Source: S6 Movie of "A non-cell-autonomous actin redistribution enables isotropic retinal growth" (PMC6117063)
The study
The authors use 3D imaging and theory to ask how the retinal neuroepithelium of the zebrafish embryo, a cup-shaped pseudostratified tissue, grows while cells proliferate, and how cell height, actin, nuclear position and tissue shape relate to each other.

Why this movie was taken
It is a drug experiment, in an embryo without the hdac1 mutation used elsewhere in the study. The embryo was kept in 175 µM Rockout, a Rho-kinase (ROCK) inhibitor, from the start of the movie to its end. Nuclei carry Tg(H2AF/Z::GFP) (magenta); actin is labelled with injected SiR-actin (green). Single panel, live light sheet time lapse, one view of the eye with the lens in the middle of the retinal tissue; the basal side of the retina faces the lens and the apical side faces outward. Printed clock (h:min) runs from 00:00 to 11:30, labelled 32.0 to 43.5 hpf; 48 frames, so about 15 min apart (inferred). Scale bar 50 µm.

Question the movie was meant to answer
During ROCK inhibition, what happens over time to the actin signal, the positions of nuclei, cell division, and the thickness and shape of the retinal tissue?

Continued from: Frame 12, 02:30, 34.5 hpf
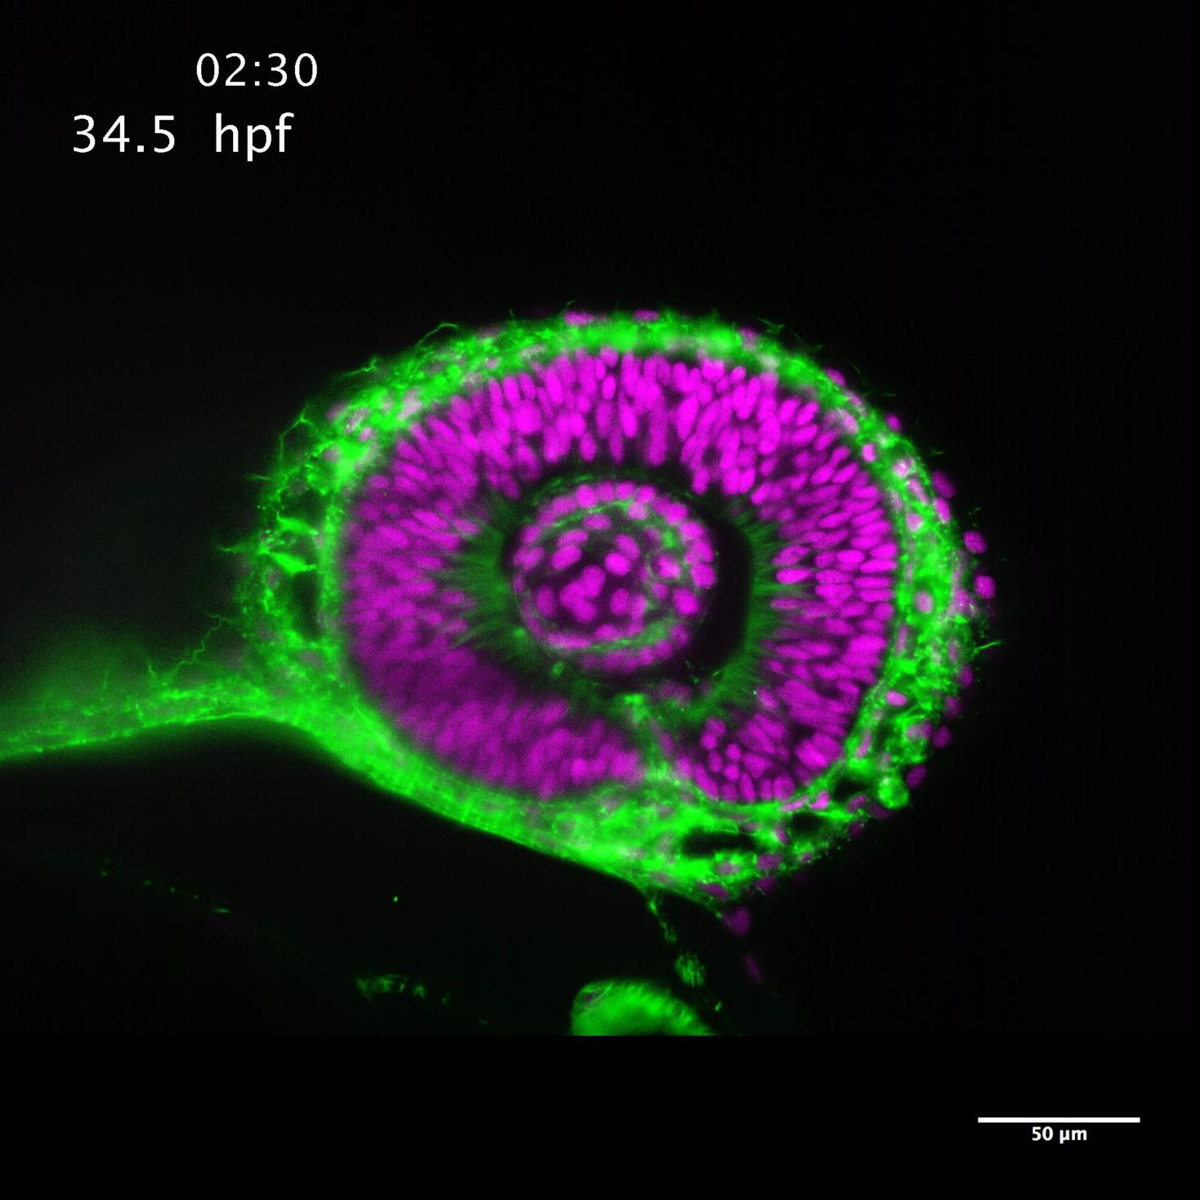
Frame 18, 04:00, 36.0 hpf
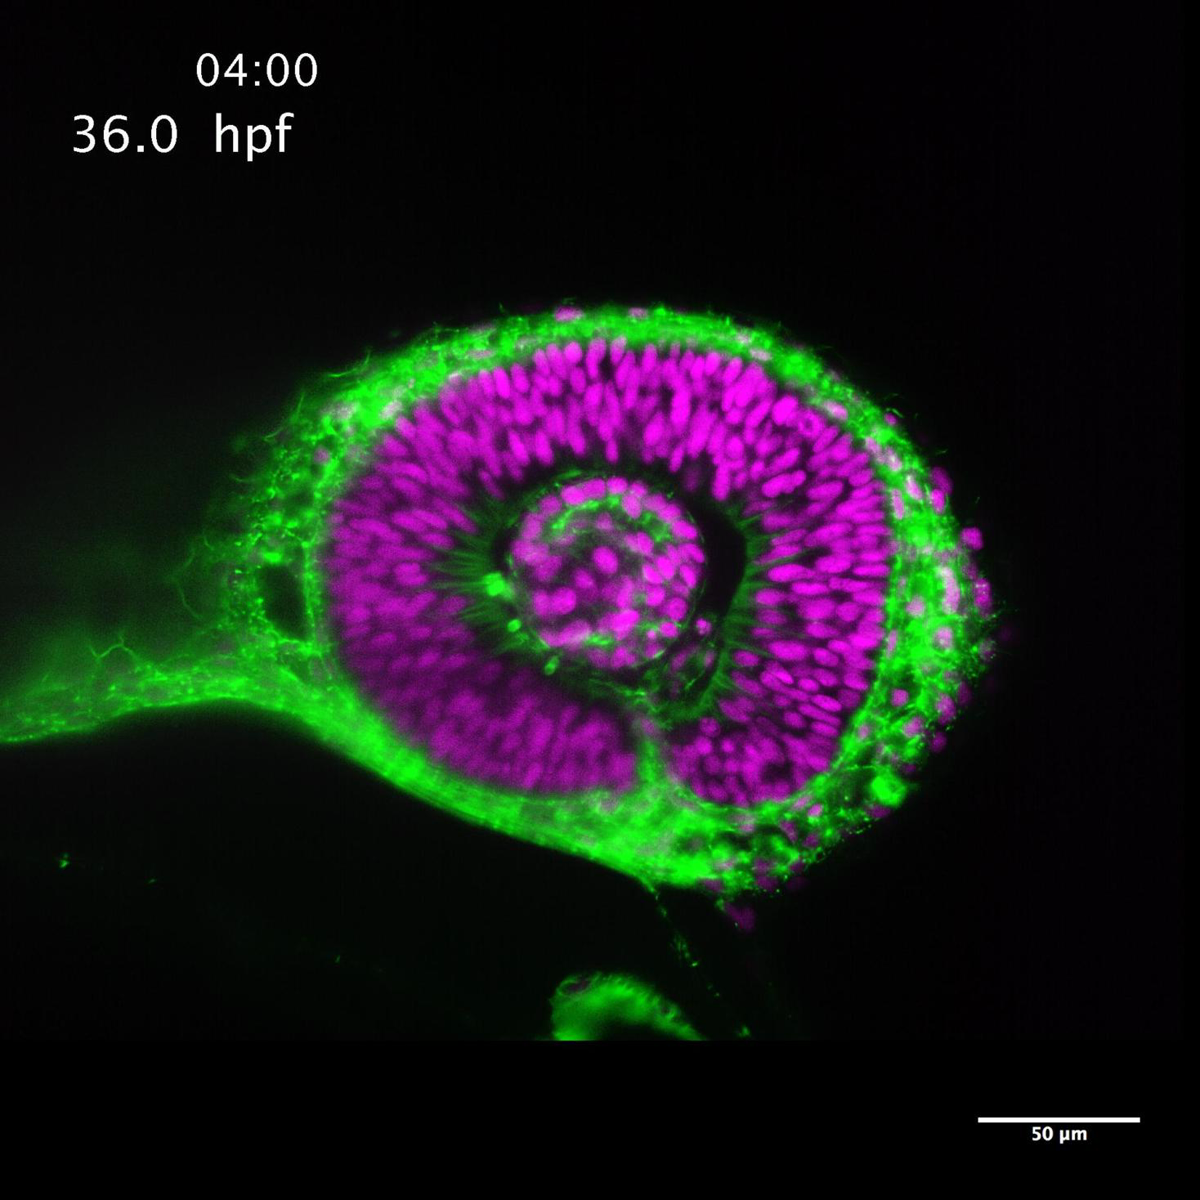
Retinal progenitors are still completing nuclear division under ROCK inhibition. At 02:45 two short, bright, parallel H2AF/Z plates lie 6-7 µm apart at the apical edge opposite the fissure, where a single broad bright nucleus stood at 02:30, and by 03:00 ordinary nuclei occupy the site. That sequence fits anaphase. Nearby nuclei show clumped, rosette-like chromatin at 03:00, and at 04:00 a chromatin ring, typical of prometaphase, lies close to the apical side away from the head. Nuclear labelling cannot show whether the cells also separate.

The epithelium keeps its radial order, with flank walls of roughly 45-50 µm. The basal SiR-actin stripes persist but begin to dim while the periocular actin does not, an early hint that the basal actin is weakening.

At the lens-retina interface on the head-facing side, compact actin-rich bodies brighten from 02:45 onward, one growing especially large. They could be rounded hyaloid or periocular cells, or swollen basal endfeet. Small nuclei also come into view between lens and retina near the fissure, plausibly hyaloid or mesenchymal cells, though their entry was not traced.

Outside the retina, periocular spikes shorten and the actin mesh becomes more granular, probably as protrusions retract. Fissure margins look closer, but actin still separates them.

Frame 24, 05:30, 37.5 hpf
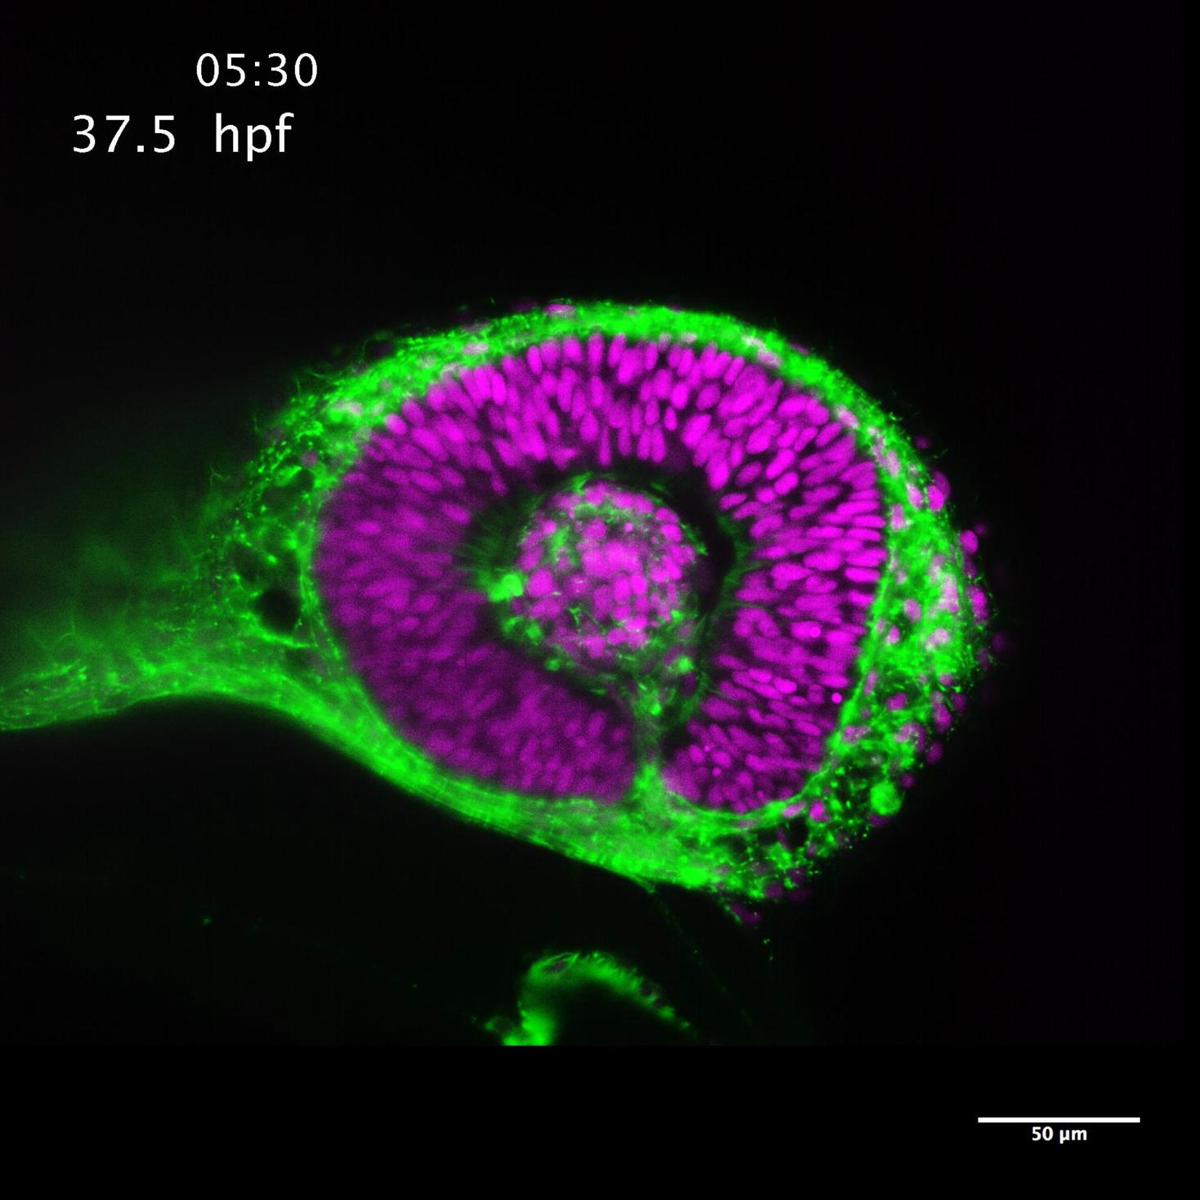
The basal actin of the retinal progenitors is weakening, and nuclei are spreading into the zone it occupied, after five and a half hours of ROCK inhibition. Away from the head, SiR-actin stripes have lost over a third of their 02:30 strength while periocular actin stays bright, and nuclei now come within about 3-5 µm of the basal surface, compared with 8-11 µm. A shrinking basal actin band could stop excluding nuclei, or nuclei could spread first; section drift through the lens also contributes. The cells remain elongated, in flank walls of about 45-50 µm.

The chromatin ring seen at 04:00 compacts at 04:15 and is replaced by two bright masses at 04:30, consistent with one more division. By contrast, a small, bright H2AF/Z sphere near the apical side keeps its form and place from 04:15 to 05:30, longer than mitosis usually lasts, so it is probably a pyknotic nucleus.

Away from the head, a crisp actin line now separates the outer edge of the retina from the periocular mesh, probably retinal apical actin, pigment epithelium or both. The large actin-rich body beside the lens persists, joined by smaller ones toward the fissure, which favours hyaloid or mesenchymal cells over isolated endfeet. The fissure margins border a longer, narrower actin-rich strip, still not fused.

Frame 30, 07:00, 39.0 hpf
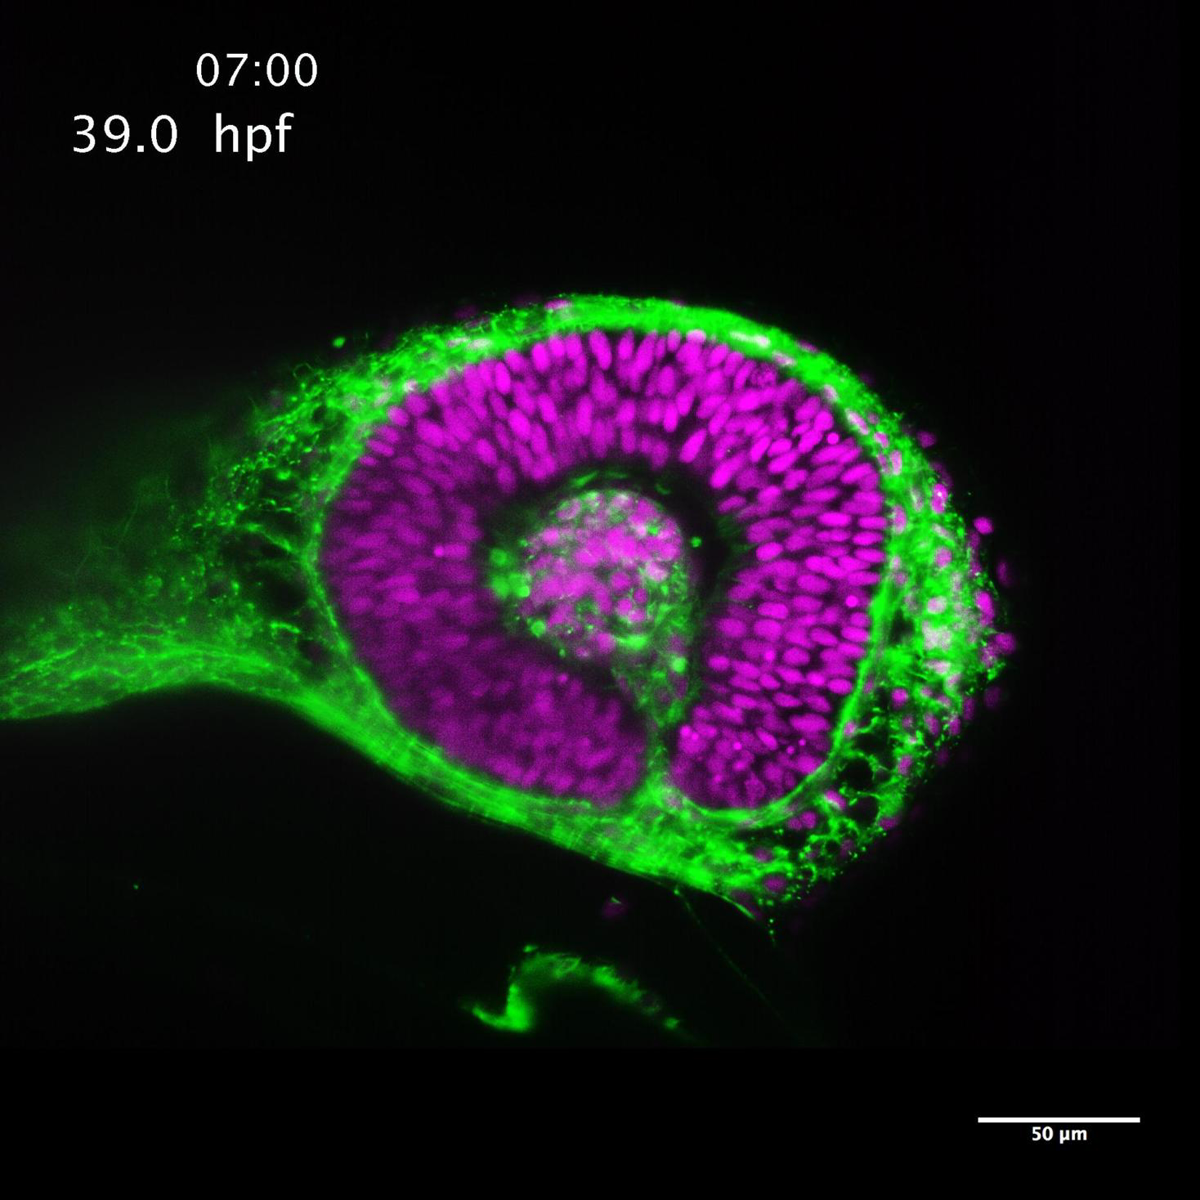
Retinal nuclei now fill most of the basal zone away from the head, as basal actin continues to fade after seven hours of ROCK inhibition. By about 06:30 H2AF/Z-labelled nuclei there lie close to the lens-facing edge over most of the flank, and the nuclear layer has thickened to about 46 µm from about 36 µm at 02:30. SiR-actin stripes fall to about a third of their 02:30 strength while periocular actin does not, so dye loss alone does not explain it. Slow drift through the lens could contribute, but the gradual course over four hours favours a real change. The retinal profile meanwhile keeps its area, near 20,000 µm², as it has since 04:00. The nuclei are also shorter, more oval and more widely spaced, consistent with relaxed lateral cortices.

Small, smooth, bright H2AF/Z spheres become more numerous, mainly beside the fissure, and several lie away from the apical surface. This favours pyknotic fragments over mitotic chromatin and suggests some cell death. No clear mitotic plate is found along the sampled apical rim since 04:30.

The large actin-rich body beside the lens is joined by a cluster of smaller ones, consistent with cell rounding or fragmentation. Periocular cells become linked by thin strands across widening spaces, suggesting weaker cohesion. Actin-rich tissue fills a broader wedge behind the lens, and the fissure margins remain unfused.

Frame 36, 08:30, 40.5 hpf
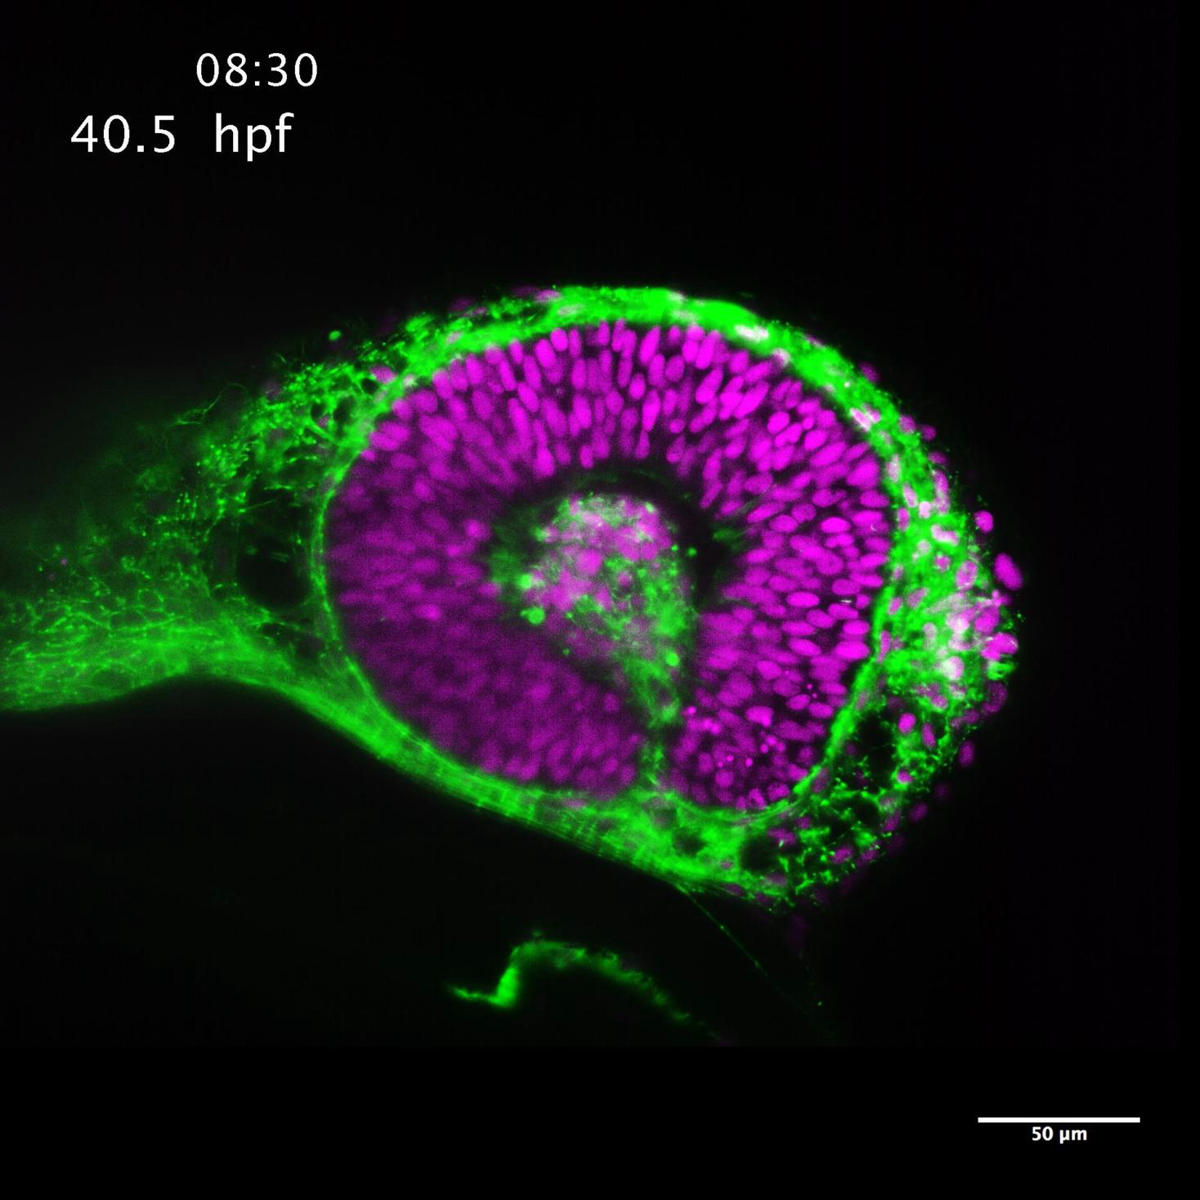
Retinal nuclei now spread through nearly the full depth of the wall away from the head, and little basal actin is left to mark a nucleus-free zone. The nuclear layer there reaches about 47-51 µm, and SiR-actin stripes are only a quarter to two fifths as strong as at 02:30. The H2AF/Z-labelled nuclei look plumper and more variably tilted than at 07:00, strengthening the case for relaxed cortices under ROCK inhibition. Cell loss could also free space, and section drift still contributes: the lens profile shows fewer distinct nuclei and more fibrous actin. The retinal profile has not enlarged.

Beside the fissure, small, bright chromatin spheres persist and become more numerous, scattered at several depths among irregular nuclei. This supports pyknosis and local cell death, from the drug or from cumulative imaging stress. No metaphase plate or anaphase is clear, but one section cannot show that division has stopped.

The fissure margins draw nearer as the actin strip between them thins, consistent with closer apposition, though fusion cannot be claimed. Outside, a large actin-poor space opens gradually on the head-facing side and periocular strands fragment, suggesting weakening cohesion. The retinal outer edge near the fissure flattens slightly, yet its actin line stays continuous.

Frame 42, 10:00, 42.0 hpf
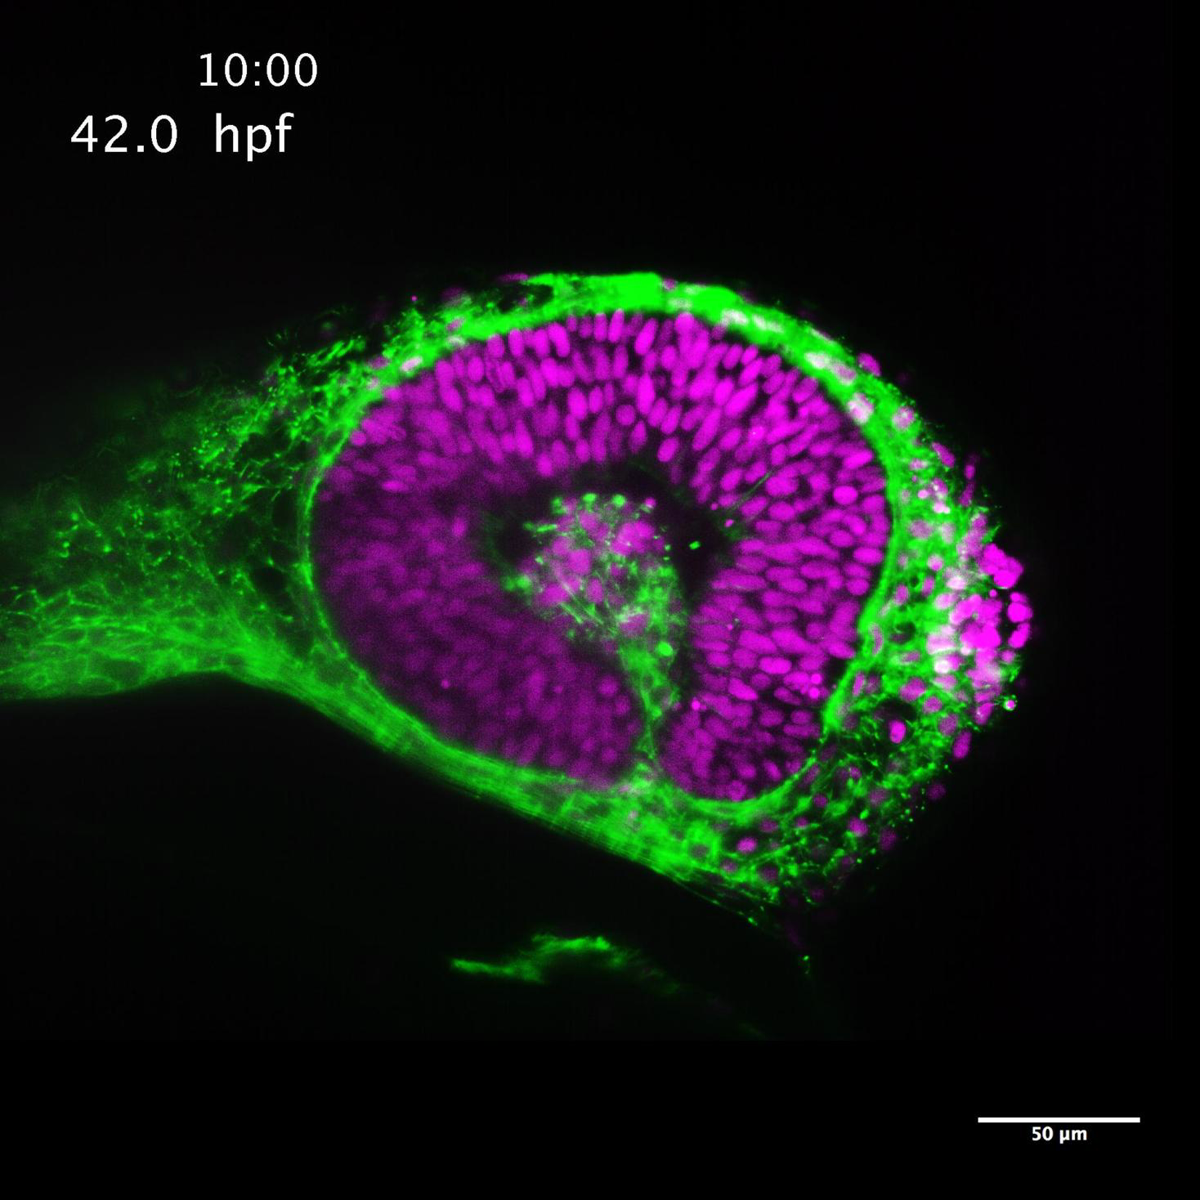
Retinal progenitors remain a radial, pseudostratified wall ten hours into ROCK inhibition, with nuclei spread from the apical to almost the basal surface and no basal actin band restored. The nuclear layer away from the head stays about 50 µm thick, packing loosens no further, and the basal stripes fade to about a quarter of their 02:30 strength. A thin SiR-actin line becomes visible from about 09:30, running radially from the basal edge between nuclei. It is probably a lateral cortex or basal process, so some elongated cells retain actin. The retinal profile is still no larger than at 04:00.

Beside the fissure, fewer bright chromatin spheres remain, perhaps because neighbours cleared the debris or the section moved, so progressive cell death is not supported. No division is certain.

The large head-facing space shrinks and fills with actin mesh, which weakens the earlier case for lost periocular cohesion. On the outer surface away from the head, plump, bright nuclei cluster and bulge from about 09:15, possibly rounding, crowding or dying surface cells. A thin, continuous actin strip still separates the fissure margins.

